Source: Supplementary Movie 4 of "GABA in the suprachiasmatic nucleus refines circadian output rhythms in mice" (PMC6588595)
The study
The authors ask what the transmitter GABA does in the SCN, the brain's central circadian clock. They culture SCN slices from fetal mice that lack the vesicular GABA transporter (VGAT, which loads GABA into synaptic vesicles) or the GABA-synthesising enzymes, and record clock-protein rhythms, neuronal firing and intracellular calcium.

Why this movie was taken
To follow calcium at higher time resolution than the authors' 3 s interval recordings. Left panel: wild-type (WT) slice; right panel: VGAT knockout (Vgat KO) slice. Coronal 300 µm slices from embryonic day 19-20 were cultured on a multi-electrode dish; the regularly spaced black spots are electrodes (20 × 20 µm). Green is the calcium sensor GCaMP6s, delivered by AAV under the neuronal synapsin promoter, brighter when calcium rises. EM-CCD camera, 50 ms exposure every 100 ms for 1 min; the printed clock runs from 100 to 60000 msec. The file has only about 322 distinct frames, so some time points may be missing. No scale bar.

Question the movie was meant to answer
How does calcium behave over seconds, and where in the slice, with and without VGAT?

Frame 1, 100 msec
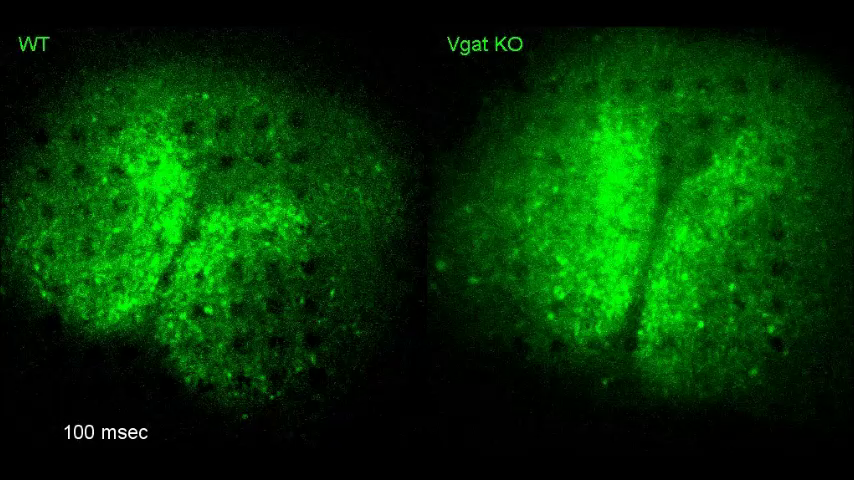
These are coronal slices holding the paired SCN, one nucleus on each side of the third ventricle, which is probably the dark cleft between the two bright lobes in each slice. From other work, nearly all SCN neurons are GABAergic, and they also release peptides such as VIP and AVP. Each cell runs its own transcriptional clock, which sets slow daily rhythms of firing and calcium. On top of these, action potentials open voltage-gated calcium channels and add changes lasting seconds or less. VGAT loads GABA into synaptic vesicles, so the knockout should lose vesicular GABA release while peptide release can remain. The experiment asks whether that loss changes fast calcium activity, and where.

At this instant, neurons in both genotypes report GCaMP6s signal, strongest in the lobes beside the cleft and weaker in the surrounding hypothalamus. Many cell bodies stand out, some in the knockout as rings, as expected when the sensor stays out of the nucleus. The knockout carries a dense bright band along one side of the cleft, with a merged glow that probably includes neurites and out-of-focus cells. This could be raised calcium, or just more sensor or denser tissue. Only change over time can separate these.

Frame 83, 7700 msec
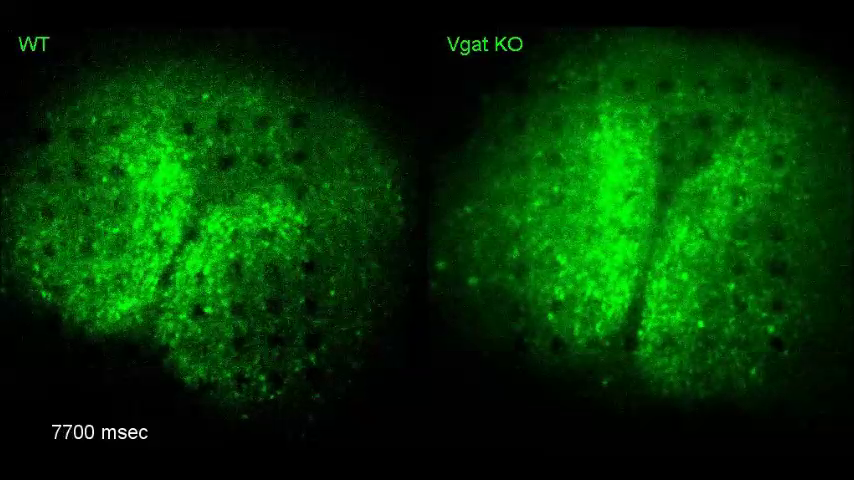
Neurons around the WT SCN fire together repeatedly over these 7.6 s, while SCN neurons in both genotypes hold a nearly steady calcium level. Steady does not mean silent: GCaMP6s takes about a second to decay, so regular firing at a few spikes per second, common in SCN neurons, would blur into a plateau. The lobes only dim slowly, as bleaching of the sensor would make them. The knockout's bright band also persists, so it is not a brief burst. Tonic calcium, more sensor or denser tissue all still fit.

In WT, GCaMP6s signal above and lateral to the lobes is already raised by 0.5 s, stays high with ripples about a second apart until about 5 s, reaches rest near 6.5 s, and rises again by almost a fifth at 7 s. Dorsal and lateral tissue move in step while the lobes change by only a percent or two, so an imaging fluctuation is unlikely. The diffuse rises suit brief shared firing in hypothalamic neurons and their neurites. The knockout shows no clear network-wide burst so far.

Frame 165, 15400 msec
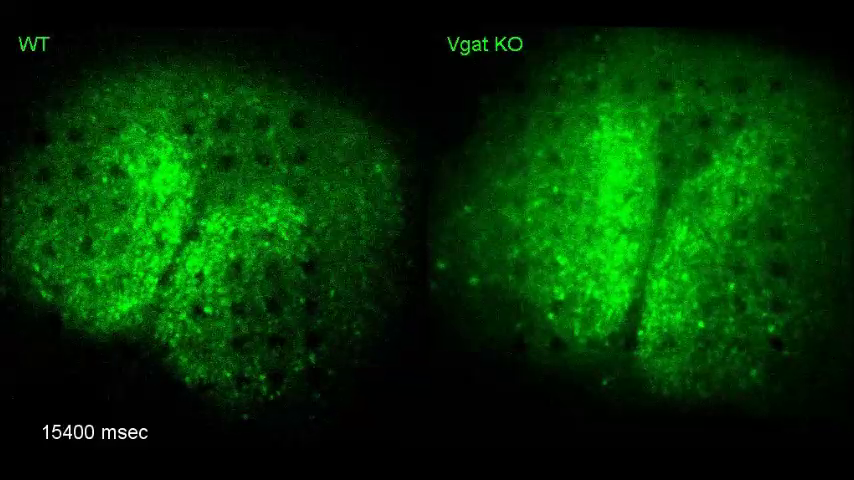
Neurons around the WT SCN fire another shared burst, their strongest so far. GCaMP6s signal above and lateral to the lobes starts up near 10.5 s, peaks at about 11 s some 40% above its preceding rest, and is back near rest by 12.8 s. Small cell bodies and what look like fine processes stand out of the diffuse glow. Its decay, over about a second, is as fast as GCaMP6s usually reports a short burst ending, so the spiking was probably brief. Dorsal tissue on both sides of the midline and the lateral tissue rise together, while the SCN lobes change by a percent or so. It follows the small rise at 7 s by about 4 s, and the signal begins to lift weakly again after 15 s.

The shared signal therefore belongs to the surrounding hypothalamus, which, unlike the SCN, has many glutamatergic neurons that could recruit one another; that mechanism is a guess. WT SCN neurons hold their plateau, compatible with tonic, unsynchronised firing.

The knockout shows no clear matching burst, and its band stays bright, so up to now losing VGAT has not produced an obvious burst across the slice.

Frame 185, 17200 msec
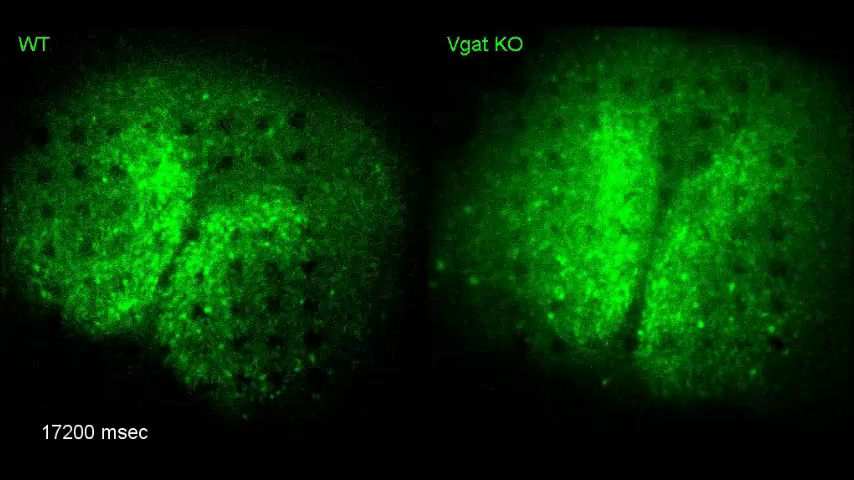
Neurons around the WT SCN probably fire a weak shared burst, while the knockout network stays quiet. In WT, GCaMP6s signal above the SCN, already lifting at 15.4 s, reaches about a fifth above its recent low by 16.3 s and is fading at 17.2 s. Lateral tissue follows with about half that gain, while the lobes do not change. The rise is smaller and rounder than the burst at 11 s, which would fit fewer neurons firing, or firing less tightly together. A few small cell bodies and a short, process-like structure in this tissue stay visible throughout, so individual neurons can hold calcium or sensor signal between events.

The SCN lobes keep their plateau in both genotypes, and the knockout's bright band neither pulses nor spreads. Tonic, unsynchronised firing still fits, but so does a high resting sensor signal. So far, knockout SCN neurons show no obvious second-scale synchrony without VGAT, but a short quiet window cannot rule out infrequent bursts.

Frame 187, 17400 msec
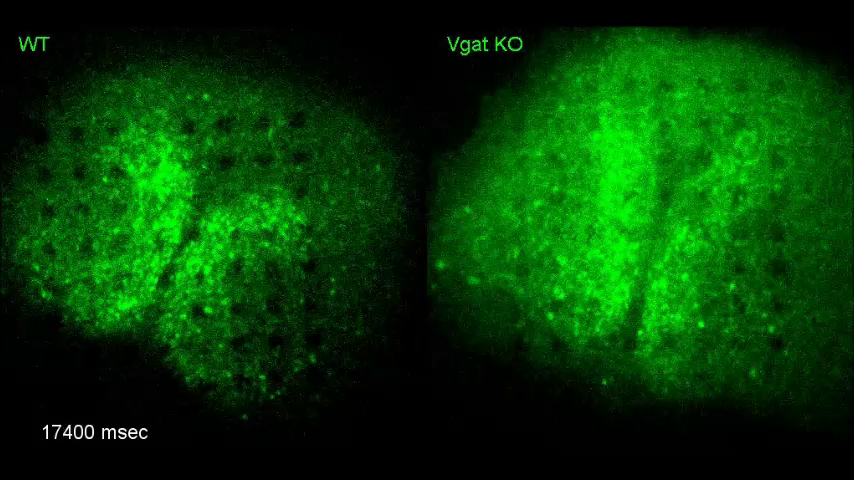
Neurons across the knockout hypothalamus have probably just fired a shared burst, the first clear one in this slice. Within 0.2 s, GCaMP6s signal jumps in the tissue above and lateral to both SCN lobes, on both sides of the cleft, while WT stays at rest. So steep a rise fits a volley of action potentials opening voltage-gated calcium channels. Near-simultaneous recruitment favours fast synapses, probably glutamatergic, over slow peptide signalling or a glial wave. The source cannot be placed, as no travelling front is visible.

The glow is diffuse and softens the cleft and electrodes, so neurites and out-of-focus cells probably contribute. The SCN lobes change much less; the bright band is near display saturation and could hide a rise, but cells in the dimmer lobe also gain little. A lamp fluctuation should brighten them too, so it is less likely.

This rise looks stronger and wider than the WT events, as expected if vesicular GABA normally restrains recruitment, but one event cannot show that.

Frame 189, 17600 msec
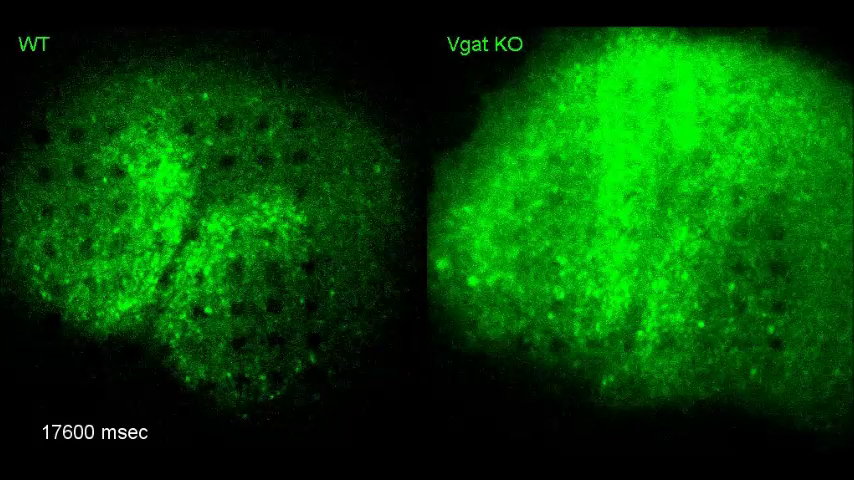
Neurons across the knockout hypothalamus are still driving the burst up: in another 0.2 s, GCaMP6s signal climbs well beyond its first jump. The largest absolute gain is dorsal to the SCN, in two columns flanking the midline, and in one lateral group where separate cell bodies emerge from the glow. The opposite lateral tissue looks dimmer only because it started dimmer: both flanks are now at least two and a half times their resting signal, and neither clearly led. The continued climb could mean sustained firing, but GCaMP6s also needs a few hundred milliseconds to report a spike volley fully.

The tissue left out is an oval on each side of the cleft. In the authors' PER2::LUC recordings of what appear to be these slices, the clock protein fills the same two ovals, so they are probably the SCN, with the bright band forming the medial part of one nucleus. SCN cells stand no further above their surroundings than before, so most of their modest brightening is probably haze from the burst around them. Without vesicular GABA release, excitation probably recruits the surrounding hypothalamus with little restraint. WT neurons remain at rest.

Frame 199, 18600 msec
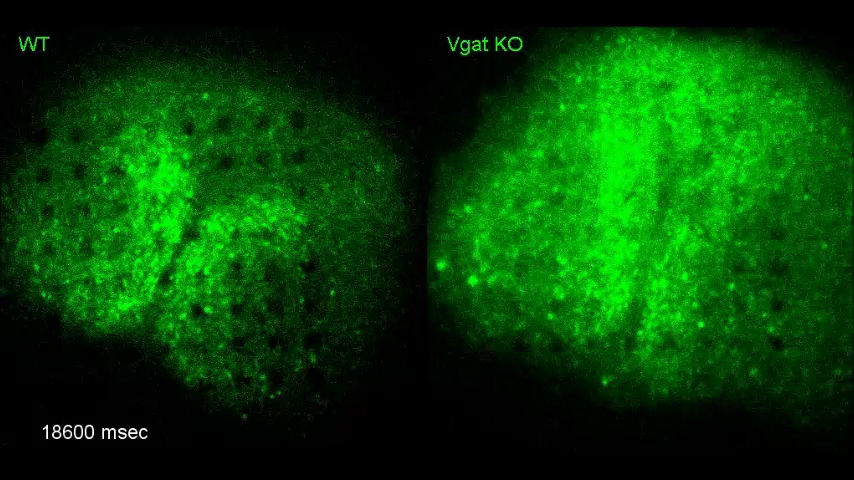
The burst in the knockout hypothalamus peaks near 17.8 s and then subsides. The dorsal columns come close to the display ceiling and the lateral group brightens further, but by 18.0 s both are dimming, and by 18.6 s the cleft and electrodes show again. About half of the gain is lost in these 0.8 s. That fall is about as fast as GCaMP6s usually follows, with a decay constant near 0.7 s after single spikes in sensory neurons (PMC5898788), so most spiking probably stopped around the peak while pumps and exchangers cleared calcium.

VGAT also loads glycine, so vesicular inhibition by either transmitter probably cannot explain the pause. Calcium-activated potassium currents or depletion of excitatory vesicles are likelier brakes, though neither is shown here.

The bright medial SCN band keeps its earlier outline throughout, and SCN cells keep the same contrast with their neighbours while the whole nucleus gains about a quarter as much as the tissue outside it. This supports a standing SCN signal separate from the burst, with the small gain mostly stray light. Saturated cells in the band could still hide a response. WT neurons fire no clear burst.

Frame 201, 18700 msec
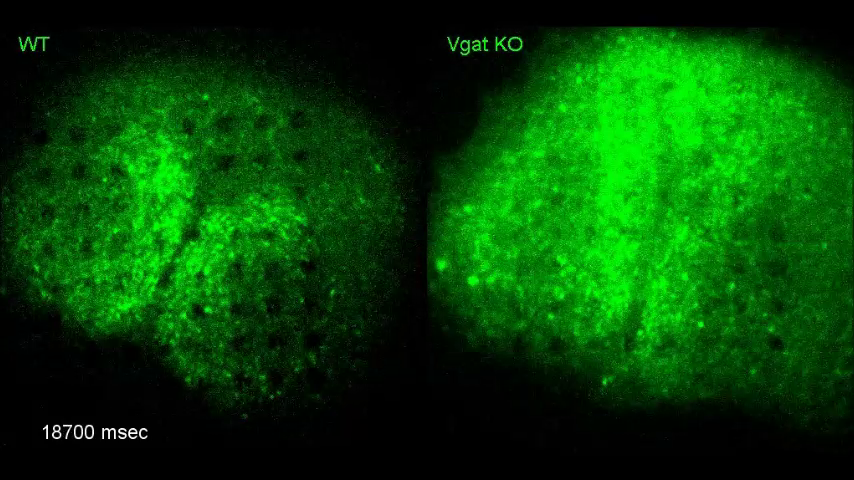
Neurons across the knockout hypothalamus are firing together again, less than a second after the first peak. Within 0.1 s, GCaMP6s signal rebounds in the two dorsal columns flanking the midline and in the lateral tissue on both sides. Reuse of the same territory suggests that the same circuit has reignited, so the two discharges form a cluster.

About half of the first calcium gain had not been cleared, so this rise adds to a leftover signal and its height does not measure spike number. So quick a restart means that whatever stopped the first volley wore off, or was overcome, within about a second, which argues against deep, lasting vesicle depletion. In other disinhibited networks, recurrent glutamatergic excitation produces similar afterdischarges, probably the case here.

SCN cells again gain little. WT tissue dorsal to the SCN lifts slightly at the same time, but the slices were recorded separately, so any match in timing is chance.

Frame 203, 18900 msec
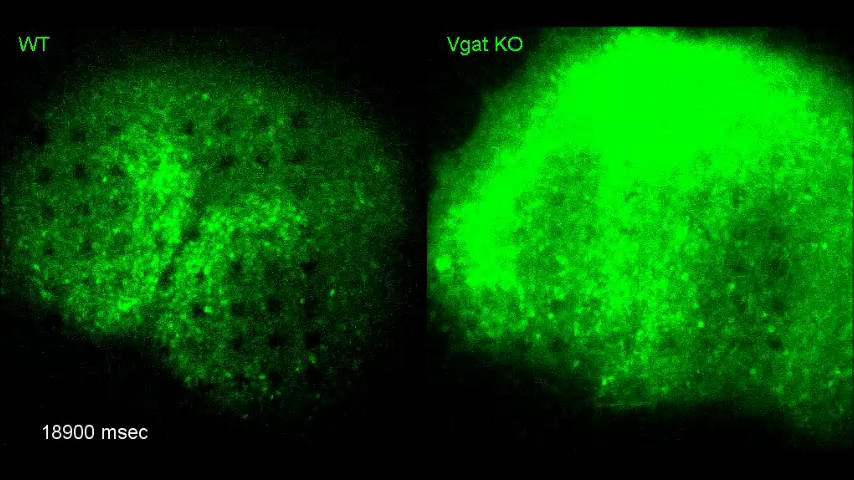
Neurons across the knockout hypothalamus turn the rebound into a second full burst within 0.2 s. GCaMP6s signal fuses the two dorsal columns across the midline and continues as an arch down both flanks, with the lateral tissue on the two sides gaining similar amounts. Tissue below the SCN at the ventral midline and a narrow strip along the cleft rise too. Both sides rising this fast still fits recurrent, probably glutamatergic, synapses. Residual calcium and display saturation prevent any comparison of the two bursts' strength.

The arch skirts the SCN. Both nuclei brighten slightly, including the ventral part of the bright band, but SCN cells that remain below the display ceiling keep their earlier contrast, so light scattered from the arch probably supplies most of this. SCN neurons have probably lost vesicular GABA release too, yet most are not swept in. Sparse local excitatory connections could explain this: losing inhibition synchronises cells only where excitation links them.

In WT, the surrounding hypothalamus is itself rising toward a weak shared burst, again without its SCN.

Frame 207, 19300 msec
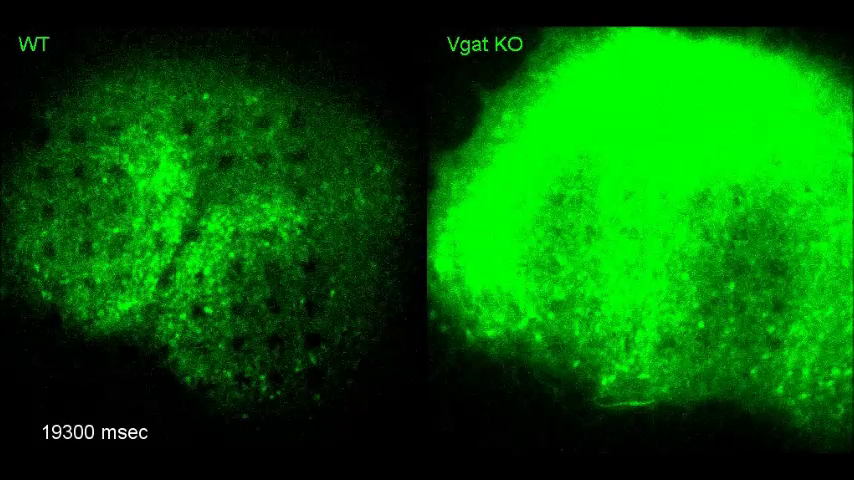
Neurons across the knockout hypothalamus push the second burst further through the tissue already engaged. GCaMP6s signal keeps climbing over these 0.4 s: the dorsal arch thickens and reaches down both flanks, and in the dimmer lateral tissue separate cell bodies light up. The climb is steepest at the start and then slows, as expected when the sensor catches up with a volley already fired, though further spiking could add to it; no separate late recruitment is needed.

The bright medial SCN band and the cleft beside it also brighten as the glow deepens, and the ventral midline below the SCN gains strongly, so burst-firing cells or neurites probably lie there. Within the two ovals that match the PER2::LUC-marked SCN, the gain is about a third of that outside, and unsaturated SCN cells still keep their earlier contrast. Most of the SCN gain is therefore probably haze, and the burst surrounds the two nuclei. Saturation prevents that test for much of the medial band, so some participation there remains possible.

WT hypothalamus reaches the peak of a shared burst near 19.1 s, about 30% above rest, with its SCN lobes almost unchanged.

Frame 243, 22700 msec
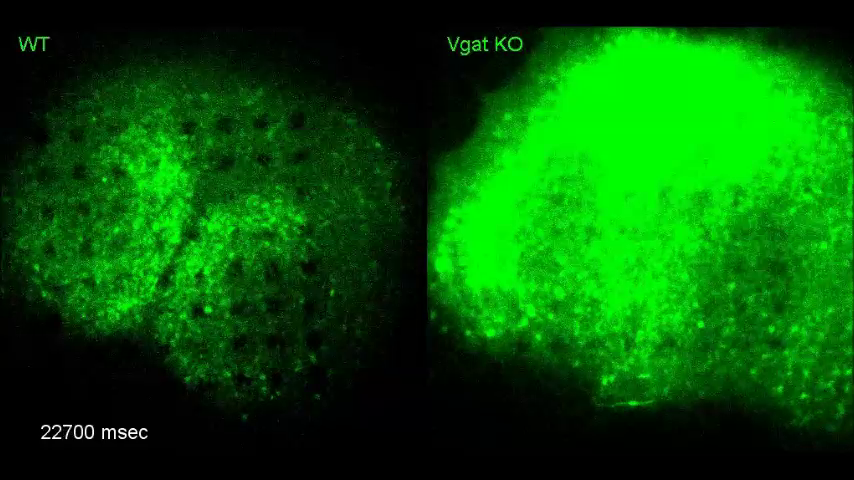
Neurons across the knockout hypothalamus sustain the second burst for about two seconds, then slowly let go. GCaMP6s signal still gains a little after 19.3 s, stays high to about 21.2 s, then recedes. The first burst lost half its gain within a second of its peak, so this plateau probably needs continued or repeated spiking, beyond sensor lag. Recurrent excitation unchecked by vesicular GABA could supply it.

The dimmer flank falls below the display ceiling first, its cell bodies separating by 22.7 s, while the dorsal core stays saturated. The core may still be firing, clearing a larger calcium load, or simply have further to fall. The two SCN ovals stay the dimmest part of the discharge, and SCN cells still below the ceiling keep their earlier contrast, so wide recruitment has a sharp regional limit. Much of the medial band is saturated and cannot be judged.

In WT, the burst at 19.1 s drains away by about 20.4 s and a weak rise follows near 21 s. One far-lateral WT neuron brightens alone from 20 s and is still bright at 22.7 s, so single cells can fire without recruiting the network.

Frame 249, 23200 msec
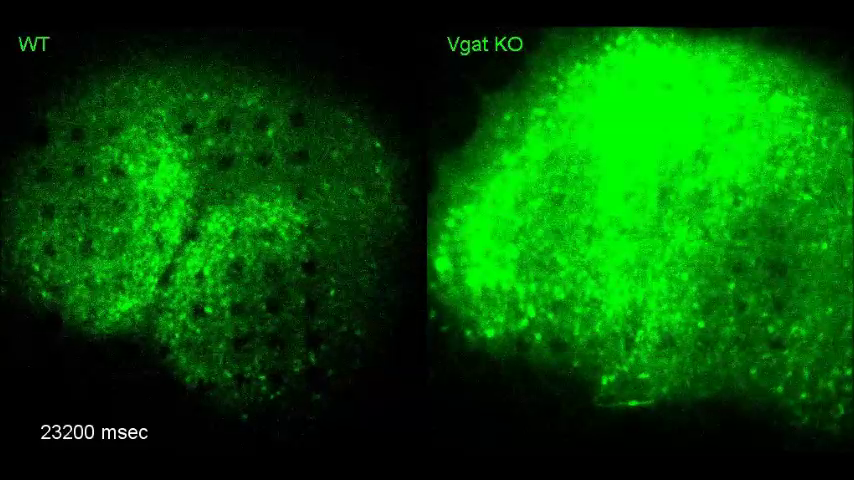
Neurons across the knockout hypothalamus are now winding down together, including the areas that stayed saturated at 22.7 s. In 0.5 s, GCaMP6s signal drops along both arms of the dorsal arch: one dorsal shoulder breaks into separate cell bodies, and cells also begin to separate in the brighter lateral group. This smooth fall, with no visible new rise, suggests that most shared spiking has stopped and that pumps and exchangers are clearing calcium.

The saturated area shrinks towards the dorsal midline, but this need not be a wave of silencing; areas with the most calcium or sensor would drop below the display ceiling last. The medial SCN band stays bright because its standing signal was high before the burst and haze from the arch still lies over it. The rest of both SCN ovals stays comparatively dim.

WT hypothalamus rests between shared events, changing little more than flicker, while the solitary far-lateral neuron stays bright.

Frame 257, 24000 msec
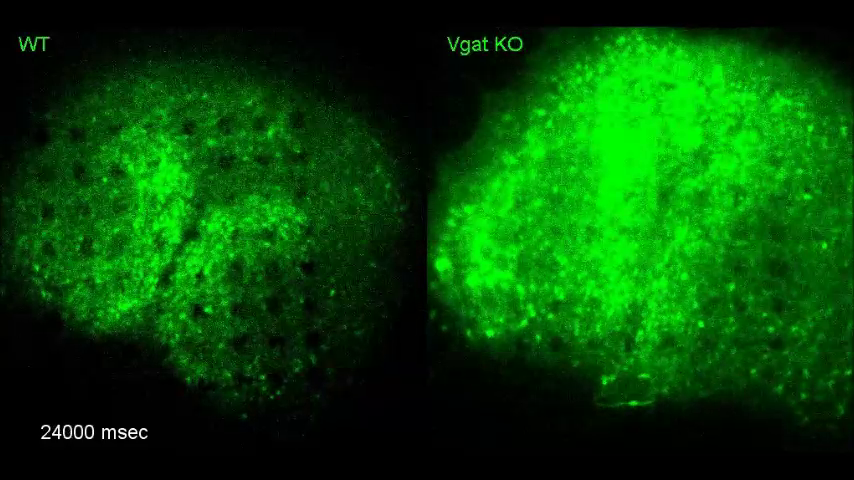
Neurons across the knockout hypothalamus keep clearing calcium without firing another visible shared burst. GCaMP6s signal falls smoothly over these 0.8 s, and the saturated dorsal core breaks into separate cells and patches. In the brighter lateral group, cell bodies now stand apart too. What stays saturated is mostly the medial SCN band, its edge re-emerging roughly where it lay before the bursts. This supports the display-ceiling explanation over a silencing wave, and a high standing signal in that part of the SCN.

The first volley rebounded within a second of its peak, but here the decline has continued for almost three seconds without reigniting. The longer discharge probably engaged stronger brakes, such as calcium-activated potassium currents or vesicle depletion. The recovery is also slower than after the first burst, as expected if a larger calcium load strains pumps and mitochondria, although scattered residual spiking could contribute.

Neurons dorsal to the WT SCN fire a shared burst here: their signal rises about 30% from 23.2 to 23.6 s and is still raised at 24.0 s. Lateral tissue follows weakly and the lobes hardly at all, so this event stays more local than the one at 19 s.

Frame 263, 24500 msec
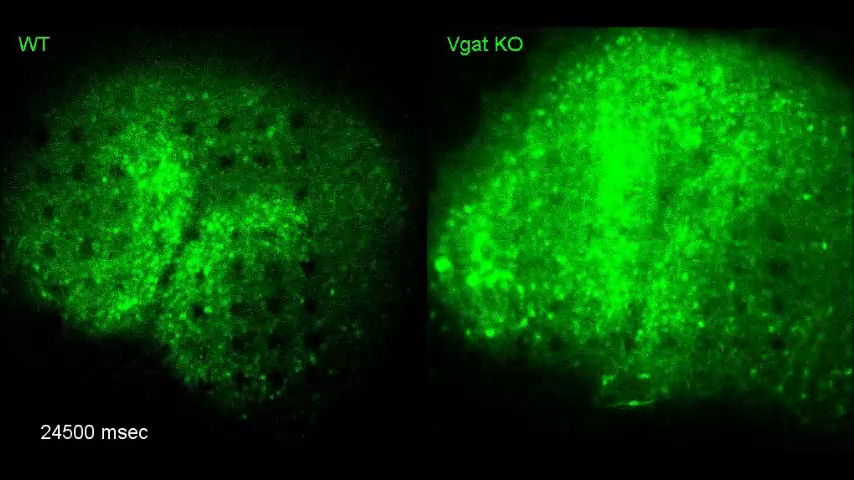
Neurons across the knockout hypothalamus are still recovering from the long discharge, with no sign of a third burst. GCaMP6s signal falls steadily over this half second: the dorsal tissue on both sides of the midline resolves further into separate cell bodies, and the brighter lateral group becomes a cluster of distinct cells. The diffuse glow between them fades while many somata stay bright. Neurites usually clear calcium faster than somata because they have more membrane per volume, so this may reflect their earlier recovery, though less out-of-focus light would also unmask cell bodies.

The medial SCN band now retreats too, its saturated part narrowing and its ventral end turning granular again. This is what a standing SCN signal should do as haze from the surrounding burst lifts, so it does not by itself show that SCN cells had joined. The rest of the SCN changes less than the tissue outside.

In WT, the dorsal burst fades toward rest, and so does the solitary far-lateral neuron that had been bright since 20 s, fitting two brief, separate bouts of firing.

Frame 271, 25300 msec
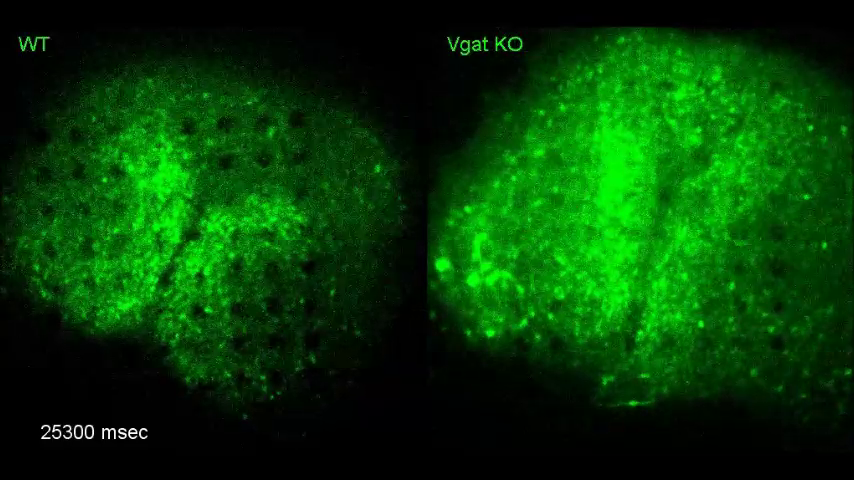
Neurons across the knockout hypothalamus keep recovering, with no third burst over these 0.8 s. GCaMP6s signal falls gradually in the dorsal and lateral tissue, and the cleft reappears as a dark line beside the medial SCN band. The band's saturated part narrows further toward its dorsal half, approaching its pre-burst outline, which again points to a high standing signal in this part of the SCN.

Recovery is now uneven from cell to cell. In the brighter lateral group, most somata dim while a few cells and a short process-like structure stay very bright. Those cells may have taken on more calcium, clear it slowly, still fire, or simply carry more sensor.

In WT, the surrounding hypothalamus stays near rest, but one small far-lateral cell brightens by 25.1 s and more by 25.3 s, roughly doubling, while its neighbours do not follow. It had also been bright at times earlier, so this is probably a repeatedly active neuron starting another bout of firing. Activity can therefore stay local here.

